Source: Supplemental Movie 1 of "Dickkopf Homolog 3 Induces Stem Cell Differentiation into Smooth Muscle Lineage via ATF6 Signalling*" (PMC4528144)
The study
The authors culture mouse embryonic stem cells (ES-D3 line) on collagen IV in differentiation medium to drive them toward smooth muscle cells, and test what DKK3 does in this process by knocking it down, overexpressing it or blocking it with antibody.

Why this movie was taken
It is most likely part of the contractility assay, a functional test of the ES-derived smooth muscle cells. Cells were washed with PBS, stimulated in differentiation medium with 40 mM KCl or 1 mM carbachol, and the same field was followed for up to 45 min. Which stimulus this file shows, or whether it is an unstimulated control, is not stated; nor is the day of differentiation. Label-free transmitted light, described as time-lapse phase contrast; greyscale, no fluorescent marker. One panel, 286 frames. Frame interval and scale are not given, and no clock is printed.

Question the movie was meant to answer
Do the ES-derived cells change shape or size during the recording, and if so, how and when?

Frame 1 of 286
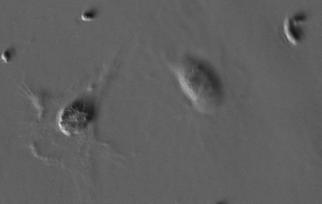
These are cells grown from mouse embryonic stem cells and pushed toward smooth muscle on collagen IV, and the experiment asks whether they can contract. In mature smooth muscle, KCl depolarises the membrane and opens voltage-gated calcium channels, while carbachol acts through muscarinic receptors to release stored calcium. Calcium-calmodulin then activates myosin light chain kinase, and myosin pulls on actin bundles anchored to the matrix through integrin adhesions. RhoA and its kinase sustain the tension by restraining myosin phosphatase. A contracting cell should draw in its margins and thicken, provided its adhesions yield; a firmly anchored cell can build tension with little shortening.

At the start, two cells dominate the field, and both appear attached. The left cell has a thick, granular centre, probably the nucleus surrounded by organelles and vesicles, within a very thin, spread skirt. Its raised, curved margins look like ruffles or folded edges, and the fine streaks running outward may be stress fibres or retraction fibres. The neighbouring cell has a smoother, oval body tapering at one end; its thin periphery is hard to trace, so its true spread area is uncertain. The small, compact bodies nearby are probably rounded or dead cells, or fragments. One frame cannot show whether either cell is already contracting.

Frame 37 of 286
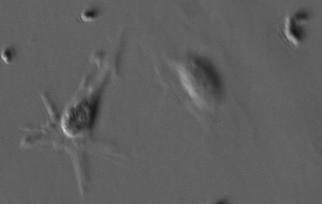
The left cell is pulling in its thin skirt while a few anchored arms hold, so a spread sheet becomes a star. The left margin first turns lumpy, then gathers into narrow processes; the lower-left curved edge fades as the arm below it becomes distinct. The arms still reach close to the old periphery, so the cell is losing spread area mainly between its attachments. Probably actomyosin tension is drawing in weakly held membrane while stronger integrin adhesions resist. The granular body stretches into a teardrop toward the thickening upper arm, where a small ruffle-like fold suggests that some actin remodelling continues.

The change is gradual, with no sudden twitch. It fits sustained contraction, but lamella collapse from reduced actin protrusion, or ordinary migratory retraction, could look similar. The neighbour's thick body stays in place and keeps its length, but its thin skirt is moving: on the flank facing the left cell, faint membrane gathers into a fold that sweeps in toward the body and leaves a fine fibre trailing behind it. Both cells are therefore drawing in thin membrane, though only the left one has visibly changed its overall form.

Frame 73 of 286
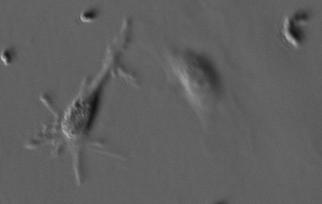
The left cell is now polarising as well as retracting, so its response is not a uniform shortening. Its upper sheet and ruffle gather into one thick arm early in the interval; the tip reaches slightly farther, then holds. From the arm's flank a side branch appears and lengthens, probably by actin assembly, although membrane left behind by the narrowing sheet could contribute. The body slims and stretches along this axis.

At the opposite end, the lower arm shortens gradually, and the left-hand processes become beaded while their tips stay nearly in place. Probably cortical tension is draining cytoplasm from membrane still held by adhesions. Simultaneous extension and withdrawal weakens the case for contraction alone and makes protrusive remodelling or early migration more plausible; actomyosin tension could serve either.

The neighbour does not contract: its body lengthens into a tapered lower end and its relief softens, suggesting flattening, though a slight focus change could add to this.

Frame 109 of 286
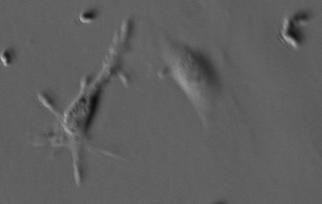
The left cell is redistributing itself among its arms: some thicken while others are withdrawn. The upper-left arm becomes a stout, continuous extension of the body and reaches slightly outward, and a short spike on the body's flank thickens. Meanwhile the beaded processes below shorten and fade without disappearing, probably as their cytoplasm drains back while some attachment remains. The body narrows as the long upper arm grows lumpier, suggesting that cytoplasm is moving into it. The lower arm and upper tip hold, so adhesions there probably bear tension.

Between the cells, a very thin, folded membrane becomes visible across the gap, bordered below by a beaded strand that ends near the side branch. The strand takes over from the fine fibre that already trailed from the neighbour's flank, so it is more likely old membrane being reeled in than a new process. It draws back into a small knob at that flank, and the side branch shortens soon afterwards. The membrane between them may have advanced briefly or only become easier to see as it folded, and which cell owns its far edge is unclear. Contact followed by mutual withdrawal is possible, but no junction is resolved. The neighbour's thick body barely changes, so its response is local and not whole-cell contraction.

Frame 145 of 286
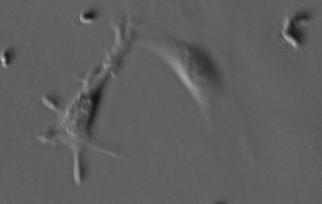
The neighbour is gathering in the thin membrane that spanned the gap to the left cell; it is not putting out a new sheet. Its flank knob is absorbed first. The folds beside it then bunch together, and the sheet's free edge sweeps away from the left cell's body, by about half the neighbour's starting body length in the middle of the interval, leaving bare substrate behind. What remains is a thicker, tapering sheet with a smooth concave rim whose narrow end stays near the left cell's upper arm. In other cells, such inward-bent edges are lined by contractile actin arcs stretched between adhesions (PMC8391736). Probably the same tension shapes this rim, with an adhesion or a cell contact holding its far end; no junction is resolved. The thick body does not shorten.

The left cell's side branch holds, then collapses quickly into a knob as the membrane beside it withdraws, probably when its tip adhesion releases. The upper arm becomes folded and splits into fingers, with fine threads beyond its tip, suggesting renewed protrusion. The upper-left arm shortens late as the body broadens, consistent with cytoplasm flowing back, and the lower-left processes gather into one stouter arm. Both cells are withdrawing membrane locally, with some protrusion, rather than shortening as a whole.

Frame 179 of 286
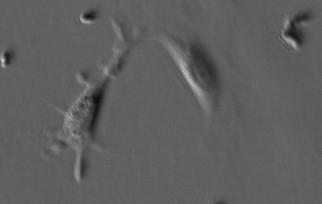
Both cells are still drawing in membrane, but neither shortens as a whole, and the neighbour is beginning to elongate. Its bridging sheet continues to withdraw: the concave rim moves toward its body and the tip stays near the left cell's arm until late, when it pulls back and opens a gap. At the same time its thick body lengthens by about a fifth and narrows into a compact spindle with a straighter, sharper edge and a better-defined lower end. Probably actomyosin tension gathers the flank until the tip adhesion, or a weak cell contact, gives way, while the returning membrane and cytoplasm fill the long axis. No lasting junction is evident, and the left cell does not visibly recoil.

In the left cell, the upper-left arm drains into the body, leaving a thin fibre, probably still stuck to the matrix. The lower-left arm rounds into a knob and the lower-right process shortens. The upper arm becomes thinner and more beaded as a knob forms on its flank. Its upper and lower tips largely hold, so the cell loses side arms but little length. Tension could drive this in both cells, but loss of adhesion or of actin protrusion could look similar.

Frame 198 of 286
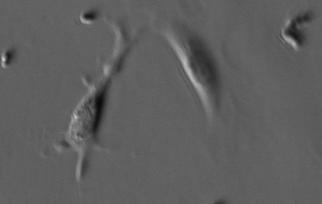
The left cell is clearing away its remaining side processes and consolidating into a spindle anchored at its two ends. The thin fibre left by the upper-left arm shortens and disappears, the flank knob shrinks to a short spike, and the lower-left knob dwindles late. Probably their adhesions release and cortical tension returns membrane and cytoplasm to the cell. The body's left margin moves inward and the upper arm becomes smoother, while the lower tip holds, so the cell narrows without clear end-to-end shortening. The arm's tip also bends and sends a thin extension toward the small compact body, evidence that protrusion continues; whether it touches is unclear.

The neighbour goes on slimming and lengthening, by roughly another tenth in this short interval, mostly at its upper end. Its inner flank draws back as its lower end tapers a little farther. Faint membrane-like lines near its upper end may be a new thin sheet or the remains of the withdrawn one, but no contact is resolved. Slow side withdrawal with tip extension in both cells fits polarisation better than a contractile twitch, although sustained tension could contribute.

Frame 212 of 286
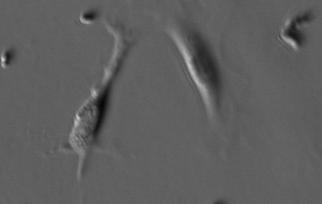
The left cell is completing its change from star to spindle, with little end-to-end shortening. Its flank spike is absorbed early into a small knob on the body's shoulder, and the lower-left knob drains to a thin stub. Probably cortical tension is returning their membrane and cytoplasm to the cell. The upper arm smooths, its curved tip beside the compact body becomes more distinct, and the lower arm thins while its end holds. Fine threads now show at the lower right, either new extensions or remnants still attached to the matrix.

Between the cells, a faint arc of thin membrane persists at first, then fades late, leaving a short, frayed stub on the left cell's arm. A weak attachment probably let go; whether it was a true cell contact is unresolved. Neither cell recoils, so little tension was likely carried across it. The neighbour's inner flank keeps drawing in and its body lengthens slightly, again the opposite of shortening. These staggered local withdrawals fit polarisation better than whole-cell contraction.

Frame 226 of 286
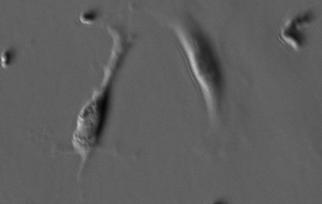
The left cell is still trimming its left side, more slowly now, and remains a spindle held at both ends. The lower-left stub drains to a faint trace and the shoulder knob flattens into the body, whose lower-left margin moves inward and becomes folded, probably as cortical tension gathers returning membrane. The lower arm thins along its length, but its tip stays near the same place, suggesting that a small adhesion still holds. At the lower right the opposite happens: a thin, curved thread stays faint but lengthens, so it is probably a new extension and not only withdrawn membrane.

At the other end, the upper arm's tip draws back slightly from the compact body, so its earlier reach there did not become a stable attachment. The frayed stub facing the neighbour persists.

The neighbour's upper inner edge draws in a little farther, while its lower end holds, so its spindle keeps slimming. A faint line leads from its upper end toward the left cell's side, perhaps a thin sheet or fibre, with no resolved contact. Neither cell clearly shortens or twitches; sustained tension without shortening remains possible.

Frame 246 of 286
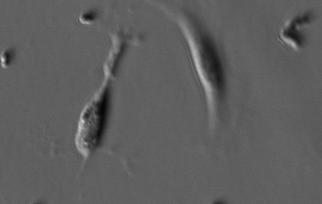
The neighbour is lengthening into a slimmer, two-ended spindle, the opposite of contractile shortening. Its upper inner edge keeps drawing in while the faint line at its upper end becomes a tapering process and its lower tip extends. Probably cortical tension narrows the flank while cytoplasm moves into both ends; actin assembly may help advance the tips.

The left cell gradually gathers its folded lower margin into a smoother teardrop body. The base of its upper arm pinches to a thin neck, leaving a lumpy segment beyond it, probably because cytoplasm drains unevenly while the far end stays attached. That end pulls back a little farther from the compact body, so the cell shortens slightly there. Meanwhile the frayed stub extends toward the neighbour as a beaded process, without reaching it, and the lower tail thins.

The curved thread at the lower right also becomes more distinct and reaches slightly farther outward. Protrusion alongside retraction still favours remodelling over coordinated contraction.

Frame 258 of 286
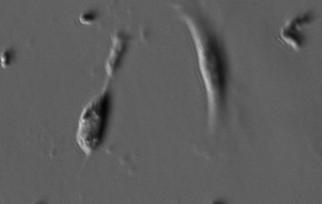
The left cell is gathering its contents into a rounder body, while its far arm stays in place as a lumpy segment joined by an increasingly thin neck. The neck lengthens gradually as the body's upper shoulder fills out and its lower margin draws up slightly. Probably cortical tension is draining cytoplasm from the neck while an adhesion holds the arm's end. The beaded process toward the neighbour thins until only an isolated-looking trace remains, and the lower-right thread breaks into beads. Both may be membrane left on the matrix, so these extensions did not last.

The neighbour's inner flank shifts steadily away from the left cell, and the thin process at its upper end withdraws, most clearly late. Its thick body keeps its length, so only this process is lost. Faint lines beyond its lower end and outer flank, the edges of thin membrane already present there, become easier to see. The sideways shift fits slow migration or repolarisation better than a contractile twitch; tension-driven retraction could contribute.

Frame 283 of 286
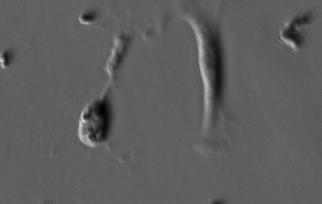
The neighbour is repolarising toward its lower end. Its upper process becomes blunter while the lower body lengthens toward the thin membrane already spread beyond it. That membrane's outer edge hardly advances; it thickens in place into a fan with a ruffle-like rim. Branched actin may be lifting the rim, or the approaching body may be filling the sheet with cytoplasm. Probably tension gathers the outer-flank fold, which sharpens and then draws in toward the body. The lower body also swings slightly back toward the left cell, so the sideways shift in my last note was not sustained migration away.

The left cell keeps rounding: its tail fades, its lower margin rises and its shoulder draws down, while the far arm holds by a thin neck. Late on, a fine side thread branches from the top of the neck and the neck is angled there, so it may be tethered partway along as well as at its end. Cortical tension with loss of adhesion fits; early detachment or stress is possible, though no blebbing is evident. Midway, lumpy membrane appears first beside the neighbour's upper end and then forms a chain toward the left cell's stub, so it is probably the neighbour's, but no junction is resolved.

The left cell has lost most of its spread area, but slowly and piecemeal, and the neighbour remodels differently. Without a stated stimulus or control, this movie cannot establish contraction.

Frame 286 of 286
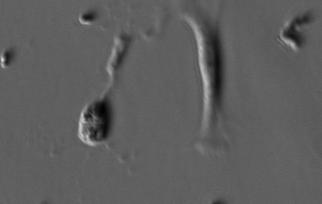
The left cell is still rounding slowly, and the neck to its far arm changes from an angled strand to a gently curved one. The fine side thread that branched at the angle fades as the curve appears, while the arm's end holds and the body's lower margin rises only slightly. A free tether under strong tension should straighten, so the bend could mean slack; but the neck was already angled at that thread, and a small adhesion or web of membrane partway along could hold a curve in a tense neck equally well. The tension there cannot be read from its shape. Granules within the body shift, but this could be active transport or passive jostling.

The neighbour keeps its length and its thin lower fan, with no clear advance over this short interval. The recording therefore ends without a twitch or shared shortening: the left cell has gone from spread to nearly round by piecemeal withdrawal, while its neighbour remains an elongated, remodelling spindle.

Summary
Smooth muscle cells shorten when calcium-activated myosin pulls on actin anchored to the matrix through adhesions. Cell shape also depends on actin protrusion and on which adhesions hold. Here two cells grown toward smooth muscle both withdraw thin membrane slowly, but end up in different shapes. The left cell starts as a thin, spread sheet (frame 1). It withdraws between its attachments into a star (by 37), builds a long upper arm (37–109), then clears its side arms to become a spindle (145–226). Its body finally rounds, still joined by a thin neck to a lumpy far arm (246–286). Probably cortical tension returns cytoplasm and membrane as adhesions release.

The neighbour starts with a thick oval body in a very faint skirt. On the flank facing the left cell this thin membrane folds and withdraws: a fold sweeps in early (by 37), and the free edge of the membrane between the cells retreats steadily from about 100 to 195, forming a concave rim. Its thick body meanwhile lengthens and narrows into a slim spindle (mostly 145–246), then turns its lower end toward a thin fan that thickens in place (by 283). Times are frame numbers because the interval is unknown; the assay ran for up to 45 minutes.

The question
Partly answered. Both cells clearly change shape. The left cell's outlined area falls by roughly 70% between frames 1 and 286 (hand outline): star-shaped by 37, spindle-shaped by 198 and nearly round at the end. The neighbour's thick body about doubles in length and narrows by roughly a quarter, with almost all the lengthening after frame 109. It also loses thin membrane on its inner side, but its skirt is too faint to measure total area, and neither cell's volume can be judged.

The movie does not show whether this is smooth muscle contraction. The changes are gradual, staggered and mixed with protrusion, without a shared twitch, and one cell elongates. The stimulus, its timing and a control are missing, and tension without shortening would be invisible. The paper's other recording, whose condition is also unstated here, shows individual cells moving, reshaping and in some cases rounding without a shared shortening, so rounding of one cell is not by itself a sign of stimulation.

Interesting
1. A thin, folded membrane fills the gap between the cells (about 72–118), then its free edge withdraws into the neighbour as the left cell's side branch collapses (by about 129). The withdrawal is clear; whether contact triggered it, and which cell owned the far edge, is not. Image each cell with a different membrane label plus cadherin, and compare isolated cells with pairs.

2. The left cell's far arm stays in place while its neck thins (246–286). That a local adhesion holds the arm is moderately likely. The neck's angle and late curve do not tell its tension, because a fine side thread may tether it partway along (273–282). Image paxillin and actin, cut the neck with a laser to measure recoil, and inhibit myosin with blebbistatin.

3. One cell rounds while its neighbour elongates. The divergence is certain; its cause is not. Differences in differentiation, stress-related detachment or mitotic rounding could explain it. Combine calcium imaging with a DNA label and a viability dye during recording, then stain the same cells for calponin and smooth muscle myosin, alongside unstimulated controls.

